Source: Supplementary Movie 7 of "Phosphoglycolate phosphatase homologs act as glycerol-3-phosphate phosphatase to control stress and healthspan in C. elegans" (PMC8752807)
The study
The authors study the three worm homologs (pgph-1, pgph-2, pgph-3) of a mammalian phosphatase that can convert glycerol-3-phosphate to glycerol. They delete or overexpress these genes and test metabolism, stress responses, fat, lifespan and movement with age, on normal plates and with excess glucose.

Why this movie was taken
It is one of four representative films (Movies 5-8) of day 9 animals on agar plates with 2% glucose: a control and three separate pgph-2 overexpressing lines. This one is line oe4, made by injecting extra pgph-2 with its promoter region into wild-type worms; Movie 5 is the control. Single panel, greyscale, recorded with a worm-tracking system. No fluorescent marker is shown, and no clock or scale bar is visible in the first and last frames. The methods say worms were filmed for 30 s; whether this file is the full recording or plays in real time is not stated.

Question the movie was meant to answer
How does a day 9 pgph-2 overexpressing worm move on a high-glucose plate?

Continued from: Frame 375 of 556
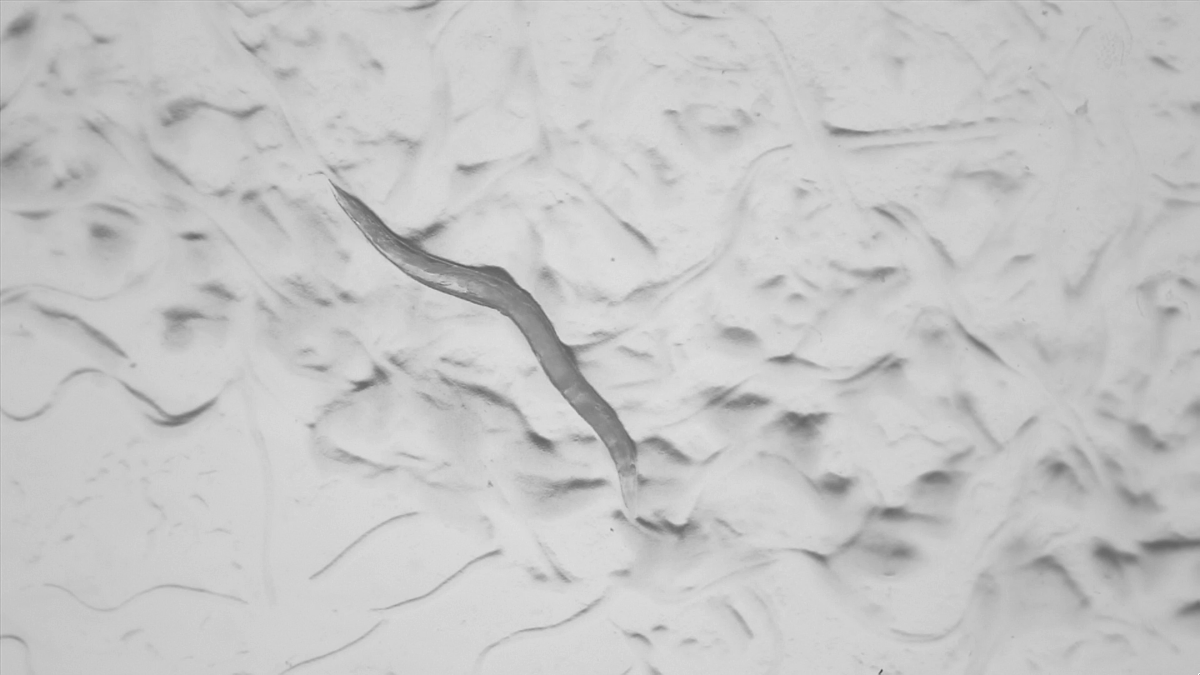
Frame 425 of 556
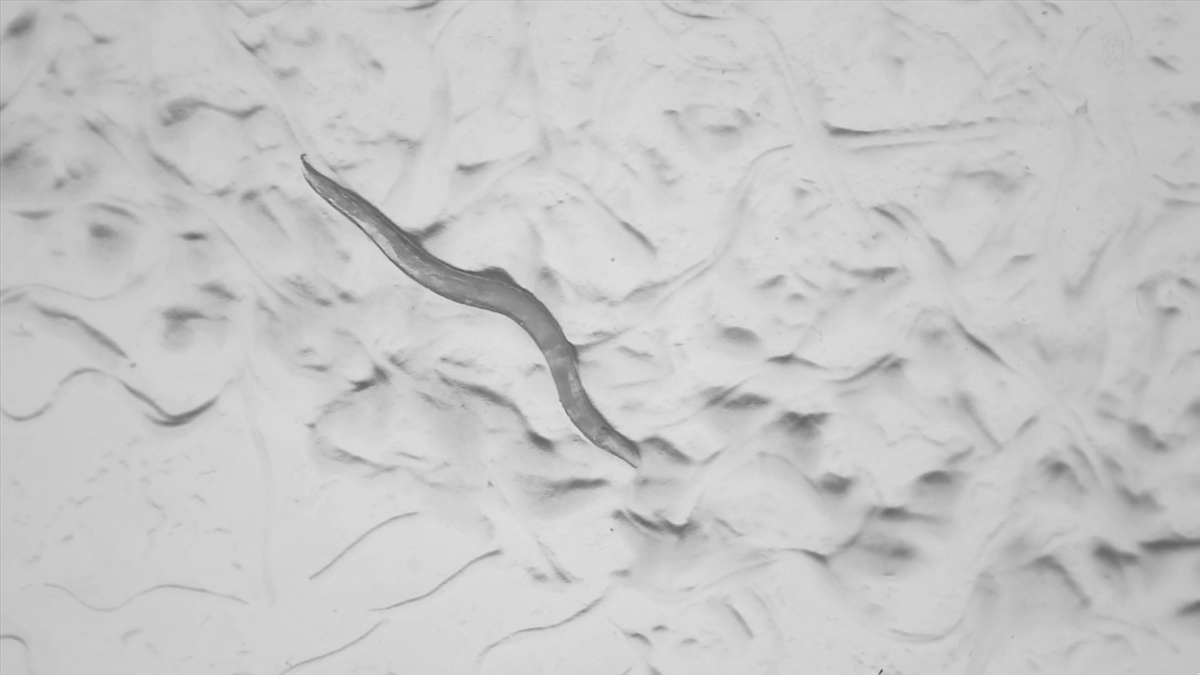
The worm is still reversing, so the backward circuit has stayed on rather than giving one brief twitch. The tail leads by about 7-8% of body length and the head withdraws by about 10%, both smoothly, at a somewhat slower average pace than the first part of the retreat. The mid-body bend again holds its place on the agar as the trunk slides tailward through it.

The trunk just behind the head also bends more deeply as the head withdraws, and it moves aside from its old track. This new curve therefore needs muscle shortening on its concave side, probably as the reverse wave reaches the front, where A-type motor neurons drive it in *C. elegans*. The extra head retreat partly reflects this curvature. The fine tail tip hooks to one side, through its own muscle or by dragging on the agar.

A sustained, coordinated reversal further favours low forward drive over muscle failure. It does not show whether a jolt triggered it, or what pgph-2 contributes.

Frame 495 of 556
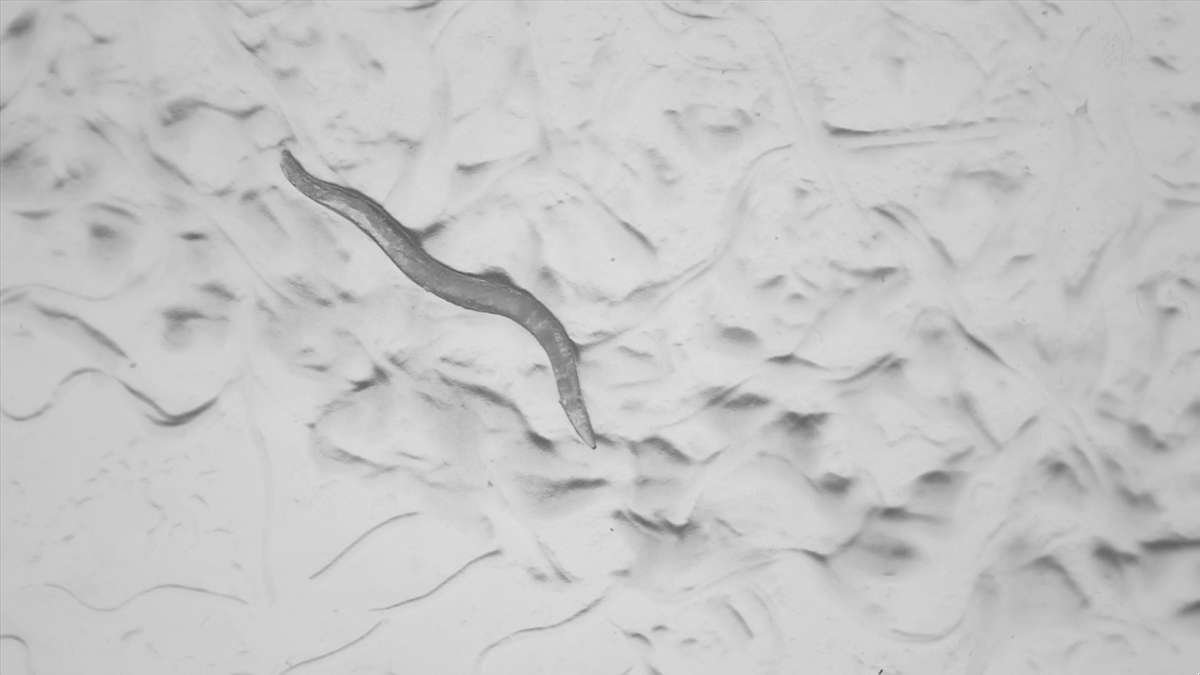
The worm speeds up its reversal briefly, then ends it and hands movement back to the head. The trunk slides back by another 7-8% of body length, fastest between about frames 430 and 450, while the tail moves slightly less as the rear curves aside and the head withdraws further. The trunk then slows and is still by about frame 475. Backward command drive therefore probably rose again before falling, and total trunk retreat since the reversal began is roughly a quarter of a body length.

As the trunk comes to rest, the head first curls further into the neck bend, then swings back the other way and reaches slightly ahead. In *C. elegans*, reversals often end in a turn that reorients forward crawling, sometimes a deep omega bend. Here there is only a shallow head sweep, and the tail has not yet followed, so forward travel has not resumed.

The fine tail tip folds back along the body as the worm reverses, as passive drag on the agar would do, leaving the rear end looking blunt; a faint dark hook that later appears just beyond it may be the tip again. An active head on a paused trunk resembles the earlier dwelling-like state; pgph-2's role stays untested here.

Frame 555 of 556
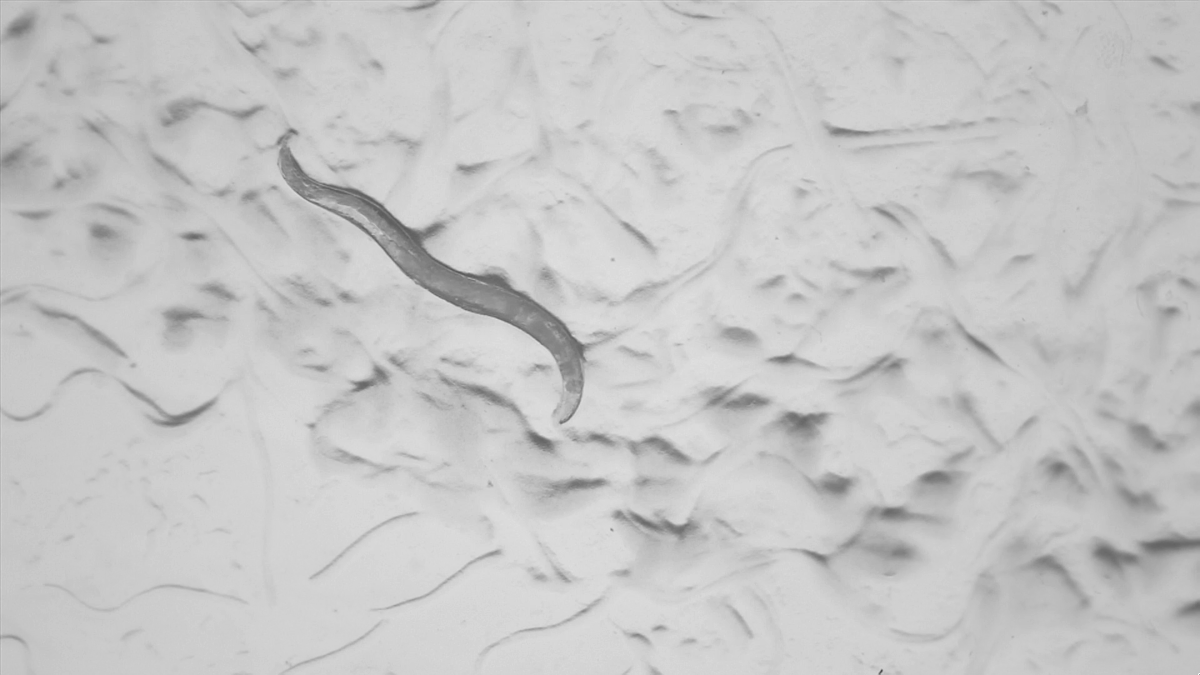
The worm creeps backward again as the movie ends, instead of turning its head sweep into forward crawling. After a short stillness, from about frame 510, the trunk slides slowly tailward while the head swings steadily into the neck bend and curls, most strongly near the end. The backward creep quickens in the last ten frames and totals only about 2-3% of body length, straightening the mid-trunk a little and deepening the bend behind the head.

Neck muscles on the concave side are probably shortening under head motor neuron control. The renewed retreat suggests that some backward command activity has returned, but it is too small and slow to show a full reverse wave. The curl could precede a sharper turn, though no omega bend is seen.

Over the movie, this day 9 worm shows slow forward creep, pauses and a coordinated reversal, so neuromuscular function persists but travel is limited. Whether extra pgph-2 preserves that capacity requires the control and many animals.

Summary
*C. elegans* crawls by passing alternating dorsal and ventral muscle bends along its body, while the head muscles can steer or probe separately. This day 9 worm crept forward a little over a fifth of a body length through bends that held their place on the agar (frames 1-325). The trunk's advance faded to about 1% of body length between frames 225 and 295, recovered briefly and stopped again by about frame 315-325, while the head flexed repeatedly.

After a small image shift at frame 334, the worm reversed within a few frames and backed up by about a quarter of a body length, peaking at about three times its early forward speed (frames 336 to about 475). It then paused with an active head and crept slowly backward from about frame 510, ending a few percent of body length behind where it began. Both directions of the locomotor circuit and the trunk muscles therefore still work, which favours low forward drive over general muscle failure. Times are frame numbers because playback speed is unconfirmed.

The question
This movie answers the question partly. It shows how this oe4 worm moves: coordinated but slow forward crawling (frames 1-155), fading to a near-stop with an active head (210-295), then a sustained reversal (336-475) and no net forward travel by frame 555. The worm is neither paralysed nor uncoordinated at day 9 on 2% glucose.

The control in Movie 5 mostly sweeps its head while its body shifts by less than a tenth of its length, so this worm's trunk travels further in each direction, though its reversal was probably prompted by a jolt. The oe1 and oe6 worms in Movies 6 and 8 each crawl forward by roughly a body length, well beyond this one. These are single animals in files of different lengths, so they do not show whether extra pgph-2 preserves movement. Later work from many tracked worms reports more body bends in pgph-2 overexpressers on 2% glucose (PMC10457390). Nothing here reports pgph-2 activity, glycerol or fat, and one short film may simply catch a dwelling worm.

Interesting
First, the head stays active while the trunk nearly stops (frames 210-295). This could be feeding-like dwelling or earlier ageing of ventral-cord drive. The mismatch is clear; its cause is uncertain. Longer tracking on and off food, with calcium imaging of B-type motor neurons and muscle, could separate these.

Second, the reversal outpaces all earlier crawling and begins almost immediately after the image shift (334-336). It is probably a tap response, which in adults usually means backing up (PMC3750945), and it reveals reserve muscle capacity; a coincident spontaneous reversal cannot be excluded. I am confident of the speed difference and fairly confident of the trigger. Controlled taps, or optogenetic activation of AVA, across ages and genotypes would test both.

Third, a pale strip runs beside the darker intestine in the rear half (frames 1, 85 and 375). It could be intestinal shrinkage or fluid in the body cavity, both reported in ageing worms, the gonad lying beside the gut, or only refraction. Confidence is low. High-magnification DIC with an intestinal membrane marker, compared with controls, would test it.

